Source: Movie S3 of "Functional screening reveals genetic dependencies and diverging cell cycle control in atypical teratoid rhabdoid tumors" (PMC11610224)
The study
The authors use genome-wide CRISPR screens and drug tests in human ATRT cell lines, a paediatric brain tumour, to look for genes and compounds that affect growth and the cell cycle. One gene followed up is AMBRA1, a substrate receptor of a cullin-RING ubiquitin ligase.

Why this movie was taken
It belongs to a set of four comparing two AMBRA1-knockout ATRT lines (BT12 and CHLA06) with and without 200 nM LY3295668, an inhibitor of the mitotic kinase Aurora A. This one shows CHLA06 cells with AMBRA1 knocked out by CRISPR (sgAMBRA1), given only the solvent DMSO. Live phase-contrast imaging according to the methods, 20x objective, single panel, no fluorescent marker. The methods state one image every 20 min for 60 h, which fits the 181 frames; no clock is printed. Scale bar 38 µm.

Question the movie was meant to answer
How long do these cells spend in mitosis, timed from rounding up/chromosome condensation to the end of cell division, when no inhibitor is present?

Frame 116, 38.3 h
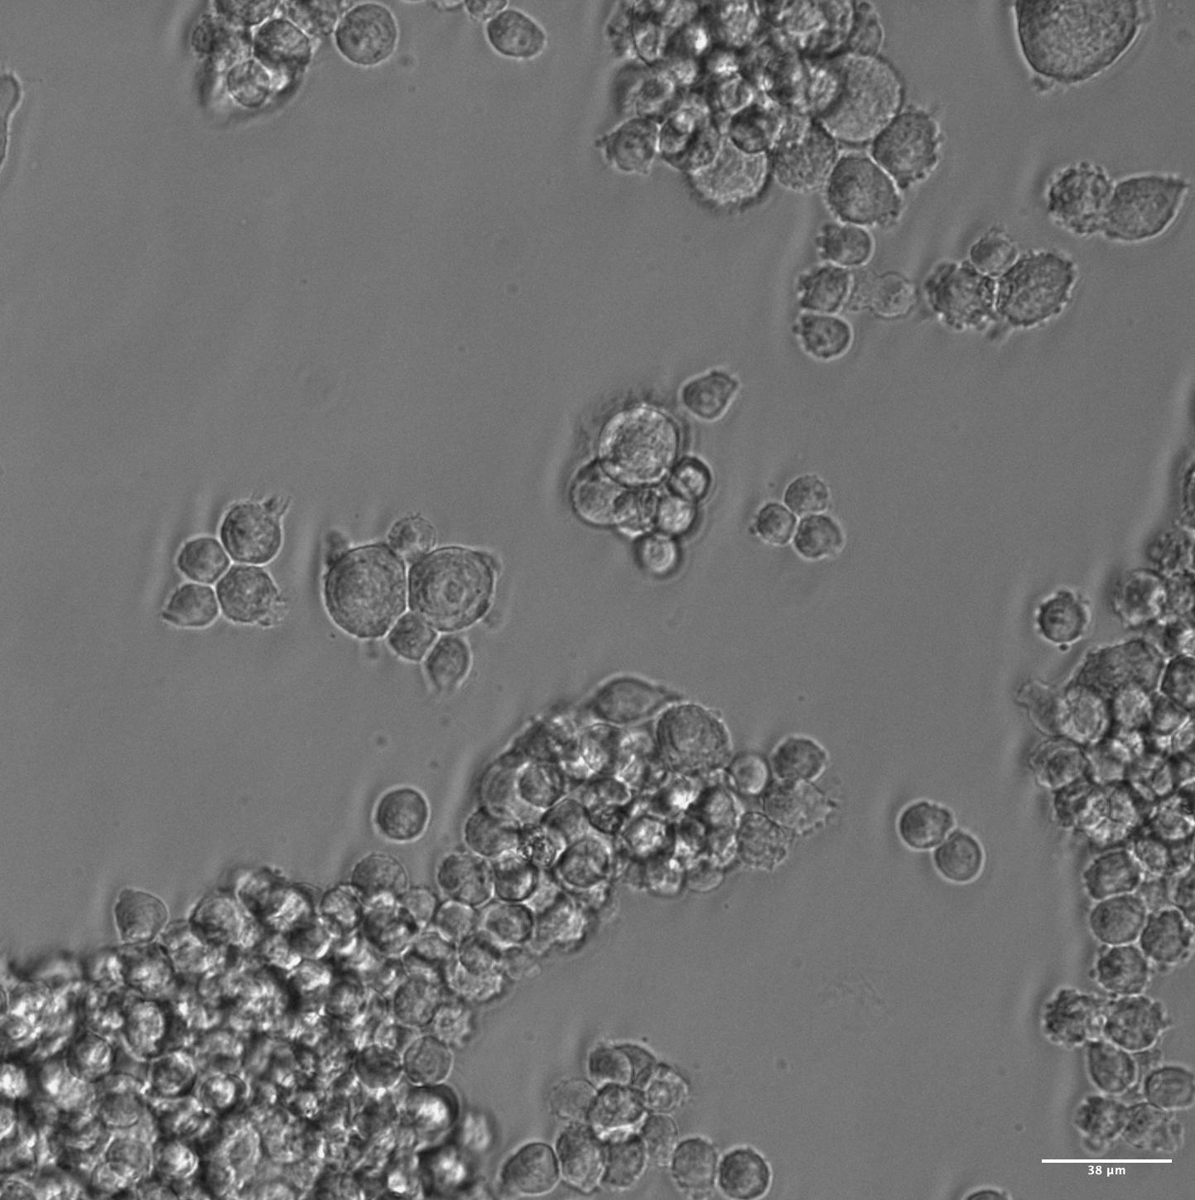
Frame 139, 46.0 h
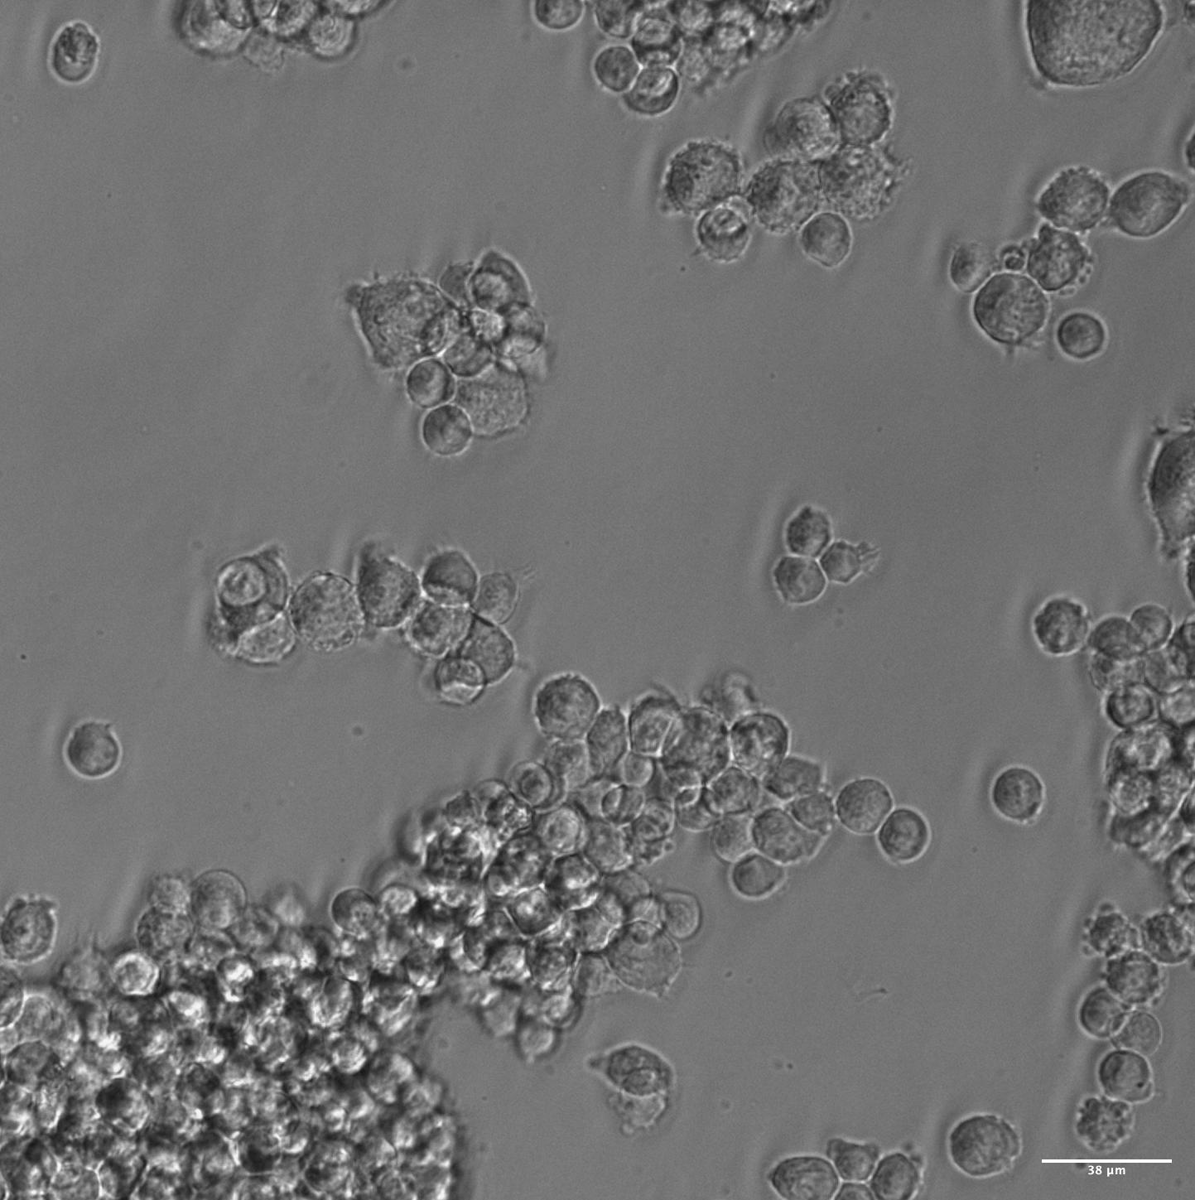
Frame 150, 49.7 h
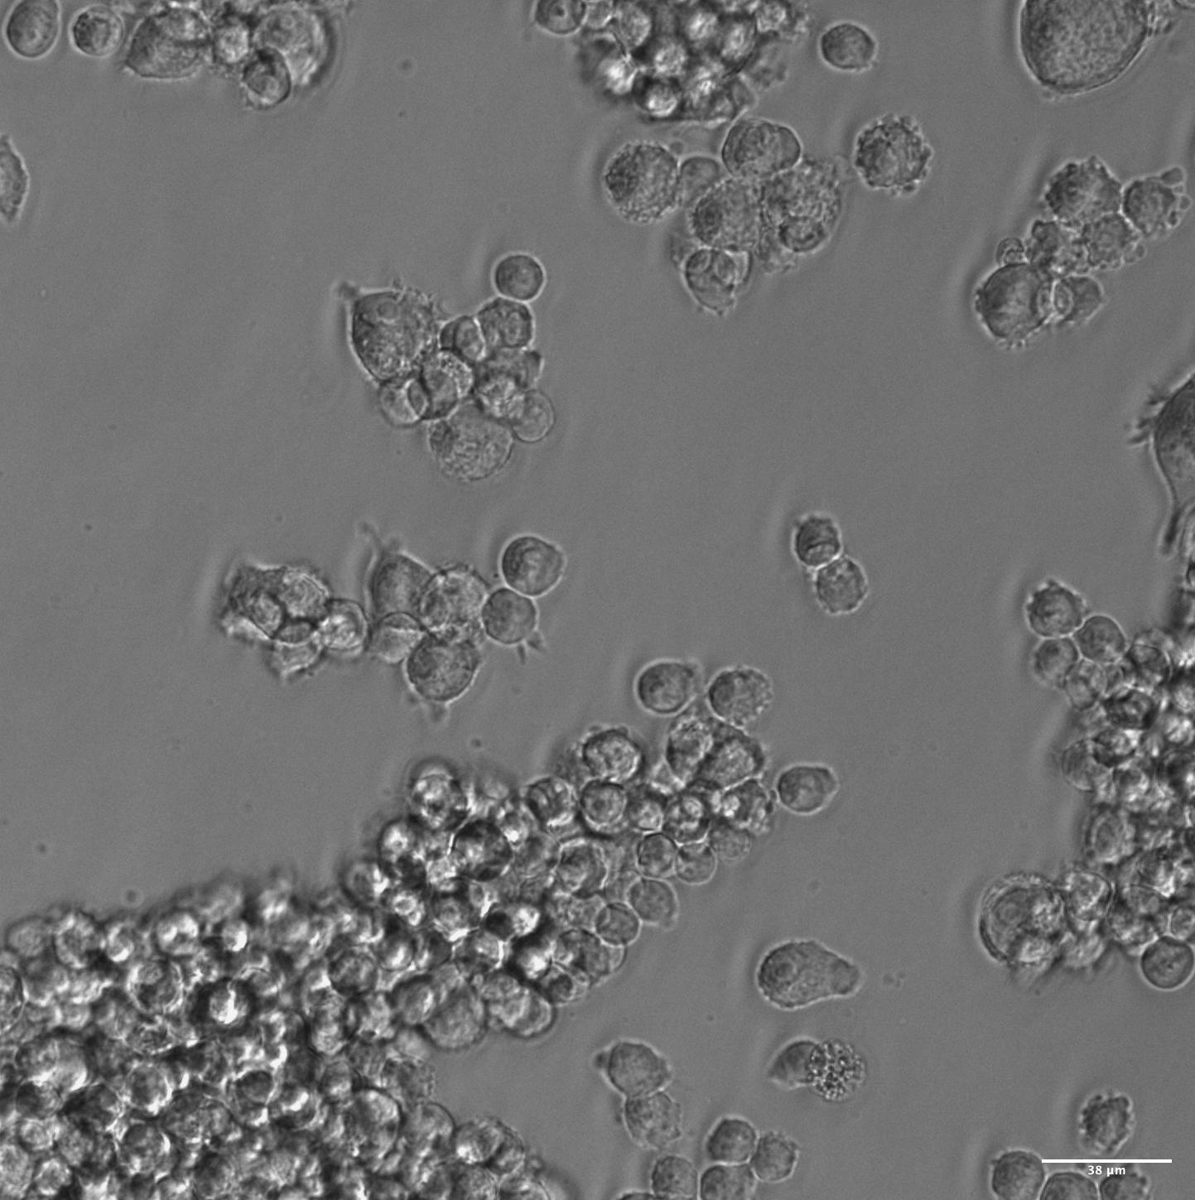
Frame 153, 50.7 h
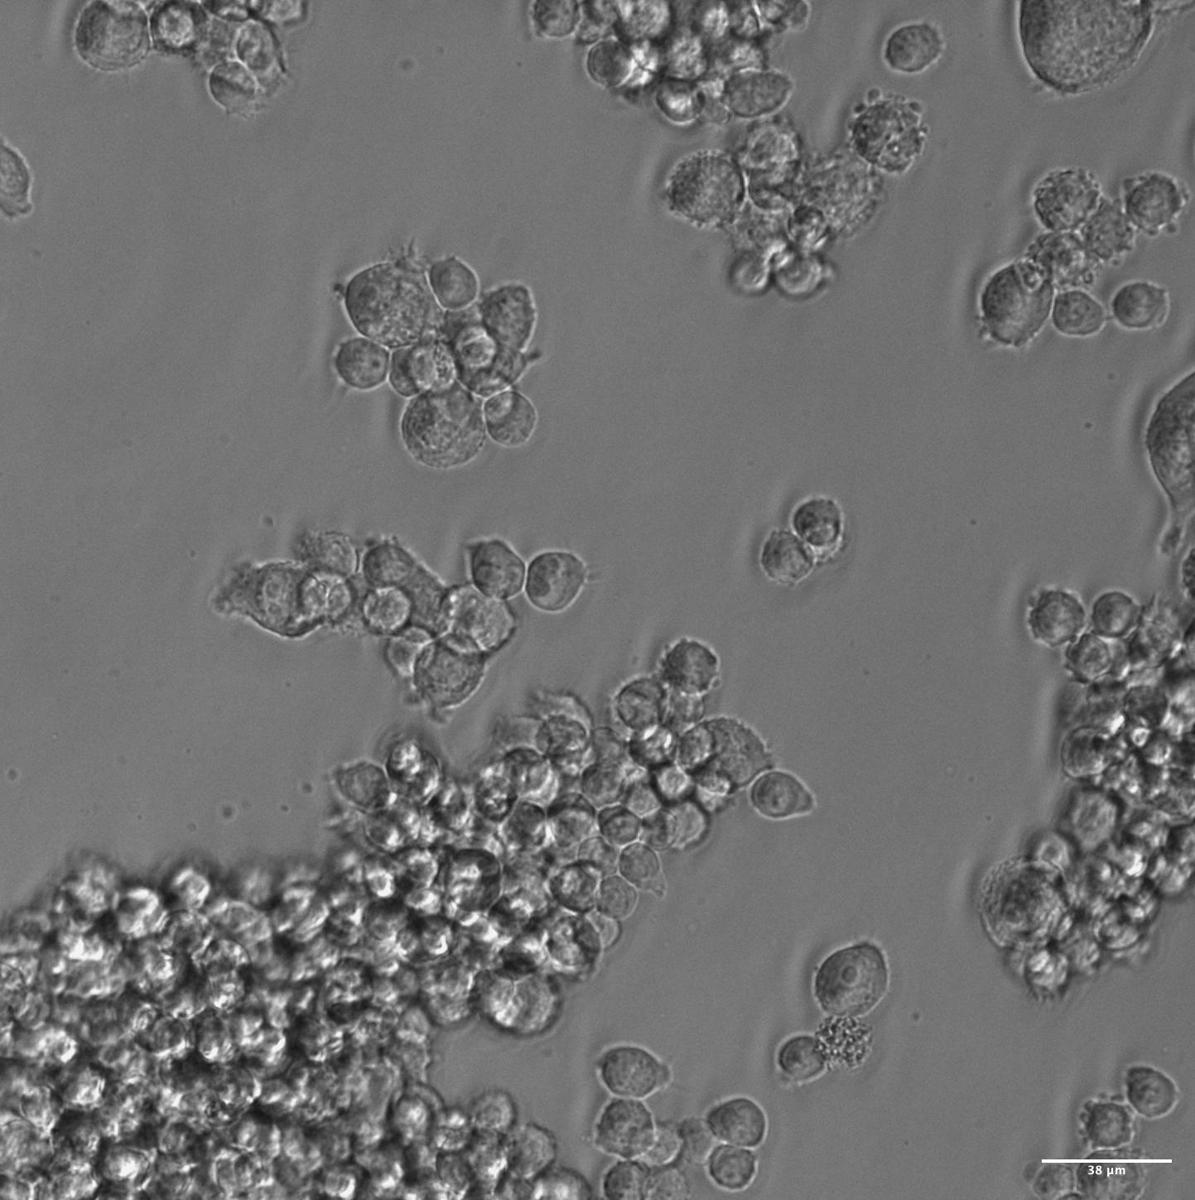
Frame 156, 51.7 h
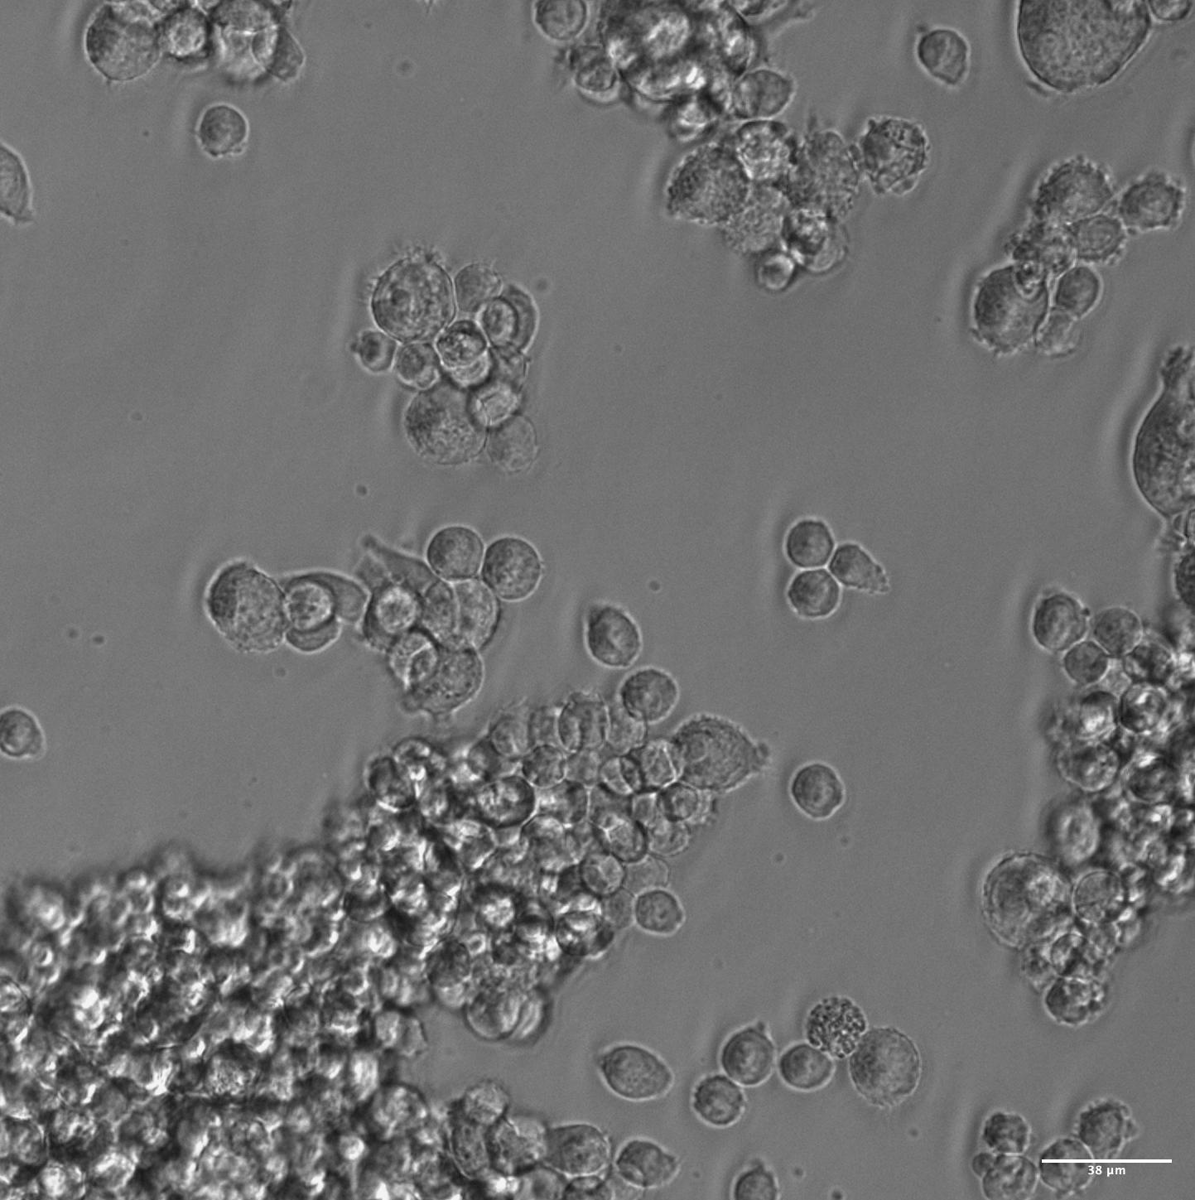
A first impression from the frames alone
Two divisions in a three-cell group imply at least one cycle of about 22 h or less. Seen in the notes and sheets: two daughters plus one neighbour form a trio at 37.7 h, the group becomes four cells at about 54 h, and a 15-16 µm member that split off divides at 59.7 h. Inference: only one of the three original members was not born at 37.7 h. If the two later divisions were of different original members, at least one was a 37.7 h daughter, giving a birth-to-division time of about 16 or 22 h. That is shorter than the roughly 27 h from the far-right sister and fits the idea that AMBRA1 loss shortens G1, but it rests on one group. A cell may have been swapped or hidden around 42.7-44.3 h, and the 54 h division is only probable.

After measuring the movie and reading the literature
One tumour cell family redivides within 22 hours
In one followed family of AMBRA1-deleted brain-tumour cells, at least one newborn cell divided again within about 22 hours, but there are no AMBRA1-normal cells in these movies, so whether losing AMBRA1 caused this is untested.

What cannot be tested comes first: the four supplied movies are all AMBRA1 knockouts and carry no phase marker. Neither an effect of AMBRA1 loss nor a shorter G1 can be shown from them, and I measured no cycle lengths in the other three.

What is seen is one family of CHLA06 cells. A round cell, next to one neighbour, divides between frames 113 and 114 (37.3-37.7 h), giving a group of three. I viewed every frame to 181. About 33 of the 46 frames before the next division show three separate cells; in the rest, cells overlap or lose focus for up to 2 h. No cell is seen to join or leave. Three cells are visible throughout the first reader's doubtful stretch near 43 h, though another cluster comes close just before it, so a one-for-one swap is unlikely rather than impossible.

At frames 160-162 (53.0-53.7 h) one member divides, leaving two small and two large cells. One large cell later leaves, rounds up and divides at frame 180 (59.67 h). Thus 2 of 3 original members divided, and only 1 of 3 was not newborn at 37.67 h. At least one newborn cycled in about 22 h or less. Which one is unresolved.

Tracing backwards, the mother is probably one of two small cells from a division at 19.0-19.3 h, so her own cycle was about 18.3 h. A bystander and cluster contacts leave doubt.

Against a generally short cycle, a lone cell in the same field stays single for at least 26.7 h in sampled frames. The cell-covered area of the whole field doubles only in about 77 h, a poor measure because cells pile up. A 60 h movie also favours catching short intervals. Automated segmentation failed to confirm the counts.

The paper used the movies to time mitosis (Fig 8B). It reports faster growth and fewer G1 cells, with more S and G2/M, in these cells (Fig 5B,C; Fig S9G). That agrees in direction, but such fractions also change if resting cells start cycling. The nearest paper I opened, PMC13291606, already reports a shorter cycle in single U2OS cells after AMBRA1 silencing. What is left as new is one interval bound in one family.

I commit to: real observation, about 22 h bound likely, cause undetermined, low interest. Lineage tracking of AMBRA1-intact CHLA06 with a phase reporter would decide; the control recordings behind Fig 8B might already give cycle lengths.

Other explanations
(a) Ordinary variation independent of AMBRA1, with slow bulk doubling (38-135 h across ATRT lines) due to resting or dying cells. For: one cell at least 26.7 h undivided in the same field. Against: nothing here. About 55%. (b) Swap or hidden cell. For: about 13 of 46 frames do not resolve three cells, and other cells pass close at 126-128 and 149. Against: three cells before and after each such stretch. About 7%. (c) The 59.67 h mother was a 53.5 h daughter or an outsider. Against: a large member of the chain followed frame by frame. About 2%. (d) The 53.5 h event was not a division. For: separation partly hidden. Against: two distinctly small cells afterwards. About 3%. (e) Selection: a 60 h movie catches only short completed intervals. Certainly present, so 22 h is not a mean.

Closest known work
Nearest: PMC13291606 (opened at passages): FUCCI live imaging of single U2OS cells (n = 100) after AMBRA1 silencing; faster S-phase entry, longer late S/G2, shorter overall cycle. Same question with a phase readout; differs in cell line and in silencing rather than knockout. PMC11610224 (source, opened): bulk growth and phase fractions in the same cells; no single-cell cycle length found. PMC12304916 (opened at passages): Ambra1 loss enhances S-phase entry in mouse cells. PMC13260899 (opened at passages): longer cycle on AKT loss in neural progenitors, linked to AMBRA1. PMC6299096 (abstract only): variable intermitotic times in a colon cancer line. Left as new: only one birth-to-division bound in one CHLA06 sgAMBRA1 family.

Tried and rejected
First trio segmentation drifted to the central clump and was discarded. The seeded version merged touching cells and lost the group at frame 179; used only for relative sizes at frame 166. Area-based doubling times (main about 77 h, BT12 DMSO about 27 h, BT12 + inhibitor about 30 h, CHLA06 + inhibitor shrinking) were rejected as growth measures because cells pile up, spread and migrate; taken at face value the 77 h would speak against fast population growth. I could not decide which original member was the older neighbour, so 15.3-16.3 h is not assigned to a newborn. The mother's birth was traced by eye only. Cycle intervals in other movies were not measured.

